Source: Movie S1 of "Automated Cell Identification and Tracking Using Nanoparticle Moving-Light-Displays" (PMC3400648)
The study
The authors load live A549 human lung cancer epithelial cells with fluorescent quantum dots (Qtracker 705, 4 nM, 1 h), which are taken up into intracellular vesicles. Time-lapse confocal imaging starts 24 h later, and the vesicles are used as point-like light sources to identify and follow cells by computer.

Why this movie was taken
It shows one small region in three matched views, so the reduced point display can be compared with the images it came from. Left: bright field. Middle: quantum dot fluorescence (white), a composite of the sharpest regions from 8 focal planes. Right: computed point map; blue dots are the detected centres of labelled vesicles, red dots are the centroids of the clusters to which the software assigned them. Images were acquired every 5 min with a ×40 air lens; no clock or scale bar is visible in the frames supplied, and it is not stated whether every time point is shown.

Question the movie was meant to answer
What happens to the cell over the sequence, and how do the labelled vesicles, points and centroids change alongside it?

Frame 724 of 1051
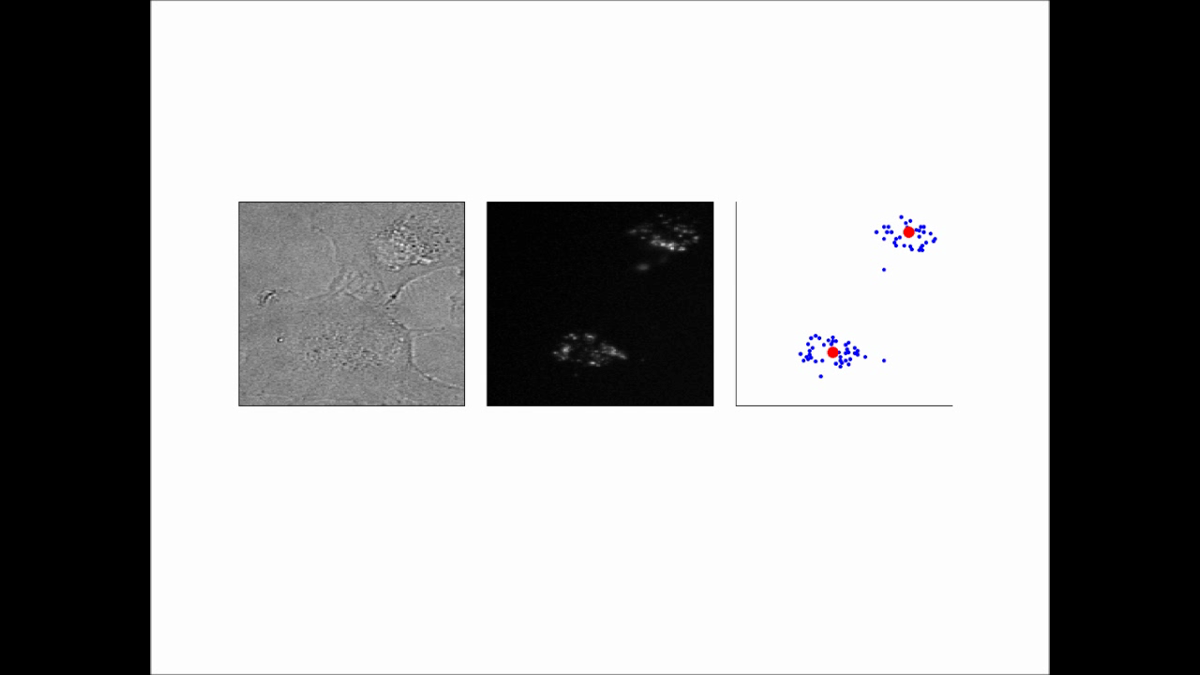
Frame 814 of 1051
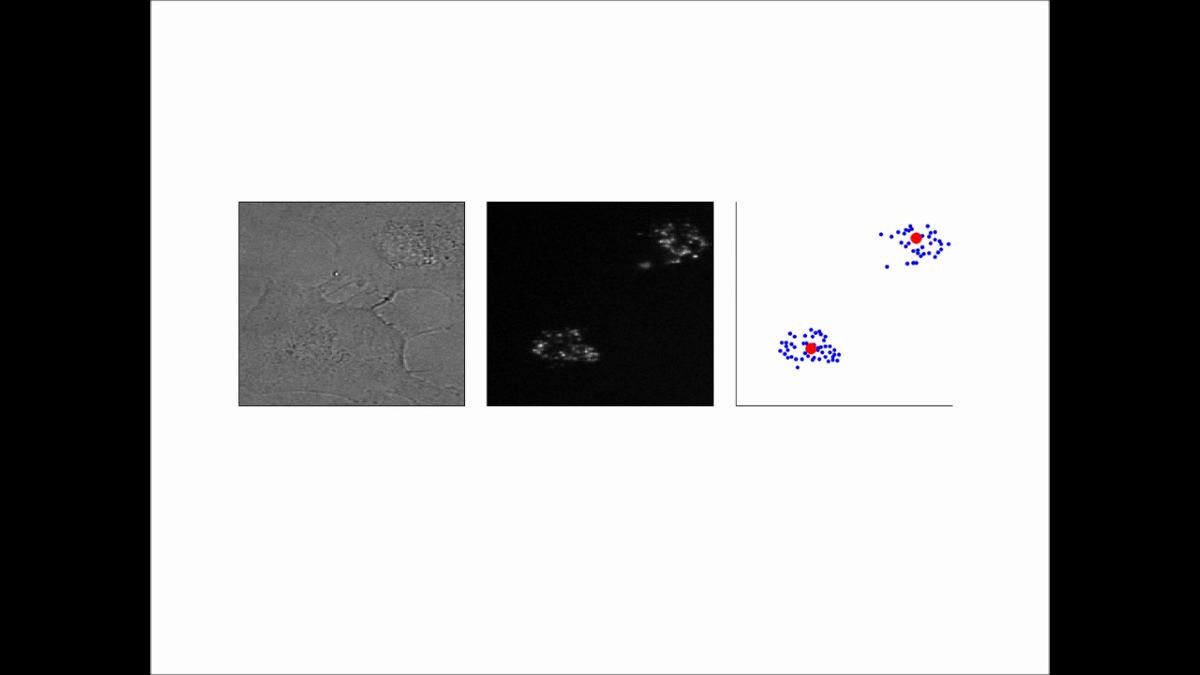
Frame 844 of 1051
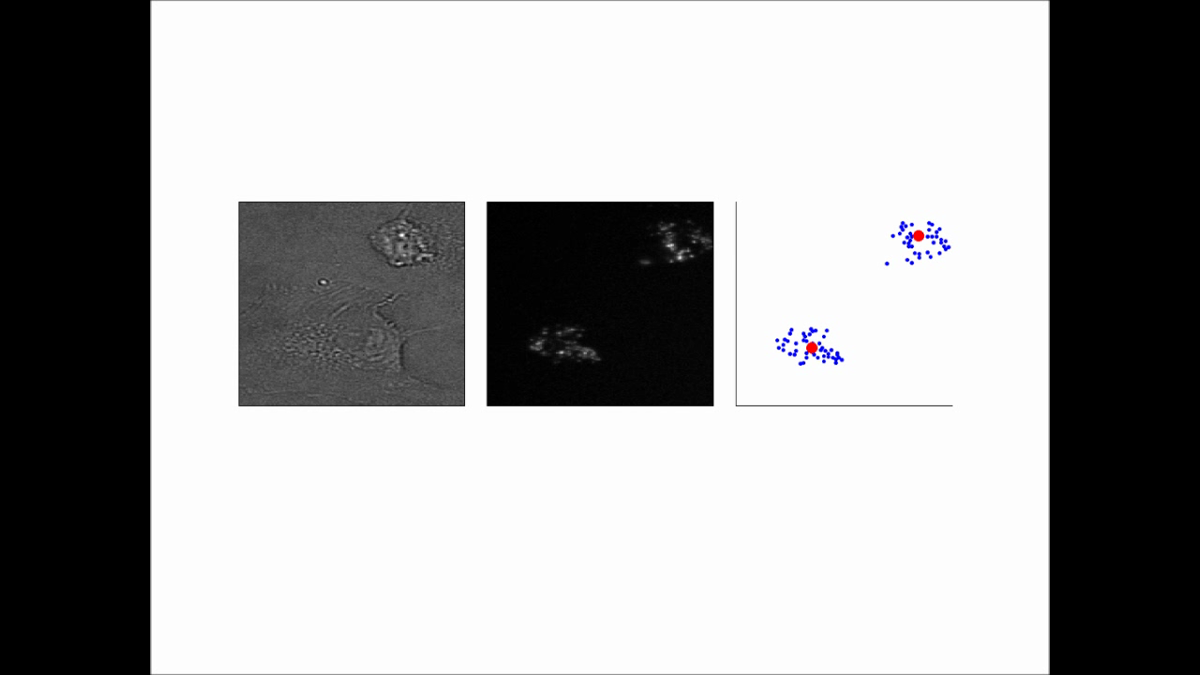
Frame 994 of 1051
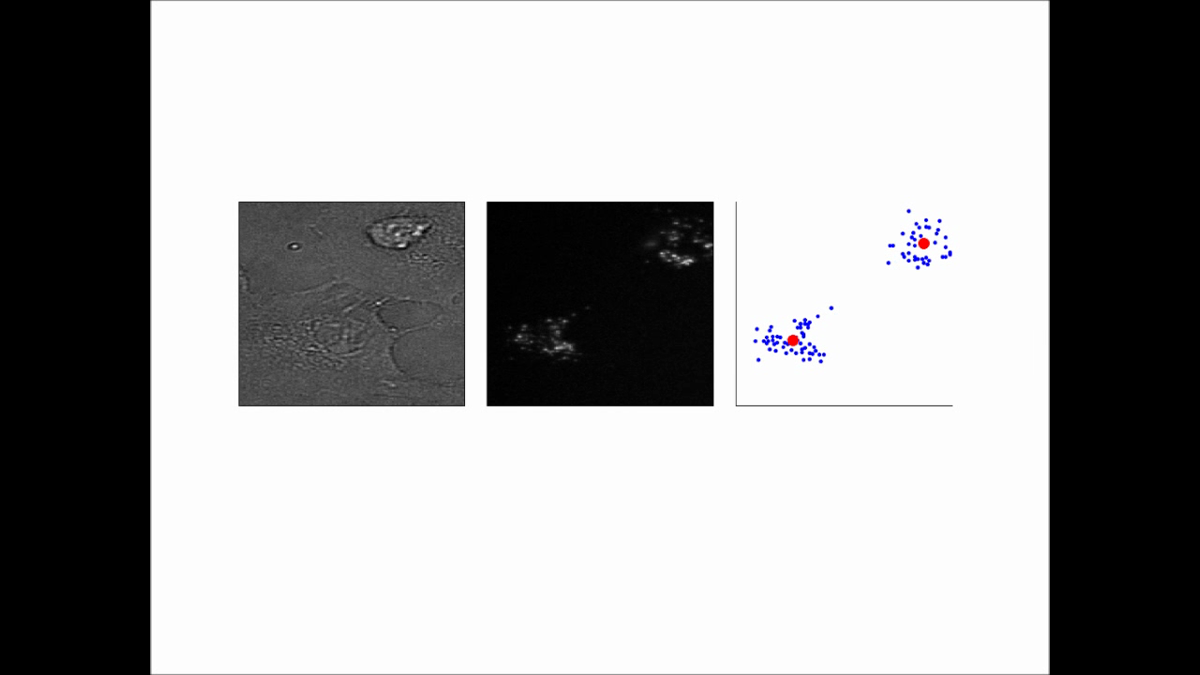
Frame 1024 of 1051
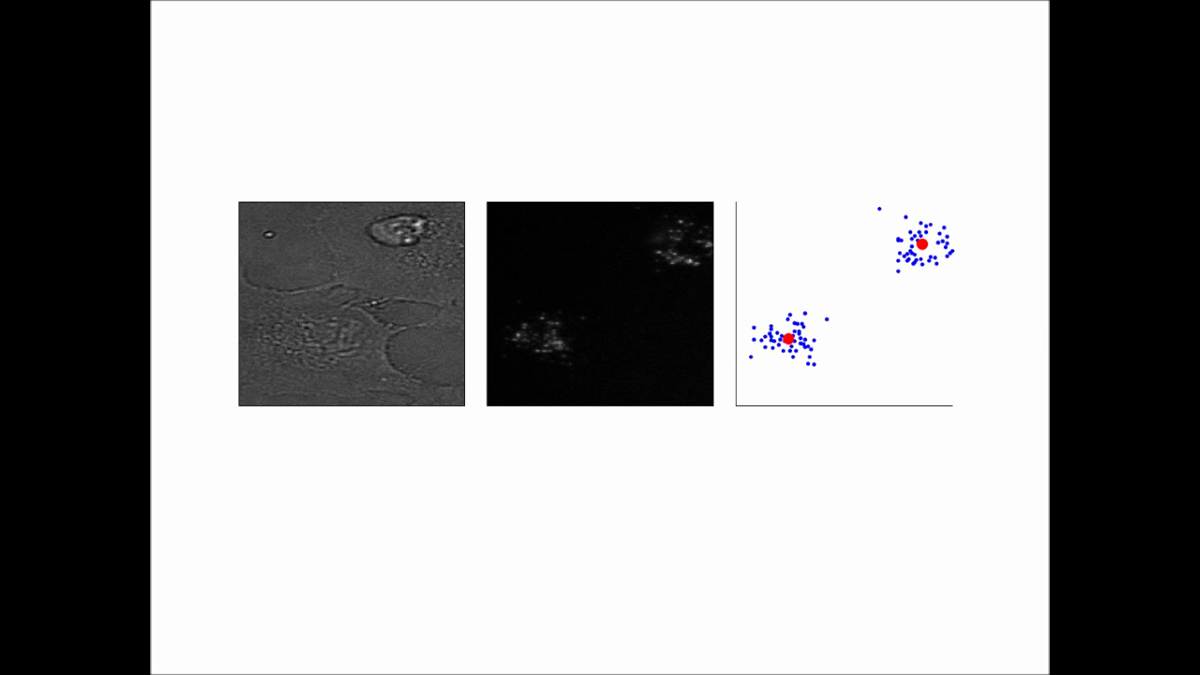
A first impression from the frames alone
The upper daughter's thick centre becomes a steep-bordered refractile body without whole-cell rounding, then slides and flattens beside its labelled vesicles. Seen: between 814 and 844 the raised granular centre becomes a bright, angular body in nearly the same outline. Granules and quantum-dot vesicles extend beyond it on the side away from the open substrate. By 994–1024 it is smoother and flatter and has shifted slightly away from the sister, while the label stays around or beside it. Whole-cell mitotic rounding would gather the granules in, so it fits poorly. Inference: candidates are a nuclear or central region that bulges and detaches mechanically from a thin periphery, early death of one sister, a large vacuole, or a second cell on top of or engulfed by this one. The onset coincides with a focus shift, so its timing is uncertain.

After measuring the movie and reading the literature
A focus change outlines a daughter cell's thick centre
The sharp-edged body that seems to appear in one new daughter cell is most likely the thick (probably nuclear) centre it already had, outlined when the focus changed across the field; afterwards it shifts away from its labelled vesicles.

A newly divided A549 cell spreads, and its upper daughter seems to grow a bright, dark-rimmed body. What cannot be tested comes first: there is no DNA dye and no raw z-plane, so the body's identity, its height and the direction of focus are unknown, and this is one body in one division.

The onset is a single step between two stills. A granular dome is there earlier, and a bright vesicle on its lower margin tracks through 16 of 16 stills spanning the step, without a jump. So the centre did not arrive at that moment.

The cause was tested in Movie S2, which shows the same division with a clock and puts the step at 220 min. Taking every label centroid except the sister, 18 of 44 patches change contrast by more than two standard deviations in that step, against 1 to 6 at each of the ten steps before. The change is therefore not confined to this cell. It is not uniform either: ten rise, eight fall, 26 do not change clearly, and counting rises alone gives chance, 23 of 45 with the sister included. In the next step 16 rise and none fall. In the main movie the sister's contrast doubles together with the body's, but part of that is display gain; after noise scaling it rises 1.3-fold, then 2.0-fold one still later. Contrast that depends on focus in bright-field cell centres is known (PMC6849568). I put a focus change at 0.88.

Some measurements disagree. Body and field contrast go together around the step (Spearman 0.83 over 190-375 min) but hardly before it (0.11) and only moderately later (0.47), with high body contrast at low field contrast near 445 min. A real change in the dome at the same time is not excluded.

What follows looks real but small. The body moves away from the sister, and label inside its core falls from 0.54 to 0.09 over stills 29-34; its minor axis does not fall steadily, so narrowing rests mainly on the spindle seen by eye in Movie S2. That the body is the nucleus is inference, from the paper's perinuclear ring and from similar centres in about 5 of 22 cells in a Figure S1 crop.

Death fits poorly: label stays with the cell for hours. A division-like doublet near 1575 min is only suggestive. The paper discusses neither body nor focus step. The first reader rightly doubted the timing. Low interest.

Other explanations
Genuine bulging or detachment coinciding with the focus change: for, body and field contrast are only moderately related outside the step, and the body gains more than the sister; against, dome and margin vesicle precede it; 0.07. Early death of this sister: against, label stays with it for many hours and a bright doublet resembling a division lies here at about 1575 min (identity by continuity only, codec artefacts); 0.03. Second cell on top or engulfed: for, closed smooth rim late on; against, it does not leave while it can be followed, to about 1130 min, and a granular dome precedes it; 0.05. Large vacuole: against, granular interior; 0.03. Mitotic rounding: against, division ended about 2 h earlier and the lamella stays spread; 0.01. Display scaling alone: contributes (normalised background texture also rose, 15.3 to 23.1), but sister and body still rise after noise scaling; 0.05 as sole cause.

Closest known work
PMC6849568 (opened, passages) is nearest: it reviews that defocusing bright-field images raises contrast and makes cell centres brighter or darker depending on side (Dehlinger et al. 2013, cited there, not opened). Same optical cause; differs in deliberate defocus, for counting oral keratinocytes. PMC8730821 (opened, passages): nuclei flatten and elongate as cell edges move; fibroblasts, no label offset. PMC6065389 (opened, passages): bright-field z-stacks give focal signatures for segmentation. PMC3400648 is the source. Left as new: nothing about the onset; only one uncaused, n = 1 shift of a probable nucleus relative to labelled vesicles.

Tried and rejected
Mid/fine texture ratio on the sister showed no clean step (0.75, 0.71, 0.81). First segmentation shrank to 861 px and is not used. Six hand-picked control cells were replaced by all-centroid counts. Pooled Spearman 0.68 is not relied on, because it splits unevenly by window. A check was too coarse for fate; a check re-viewed it. Searches in checks gave mostly unrelated papers.

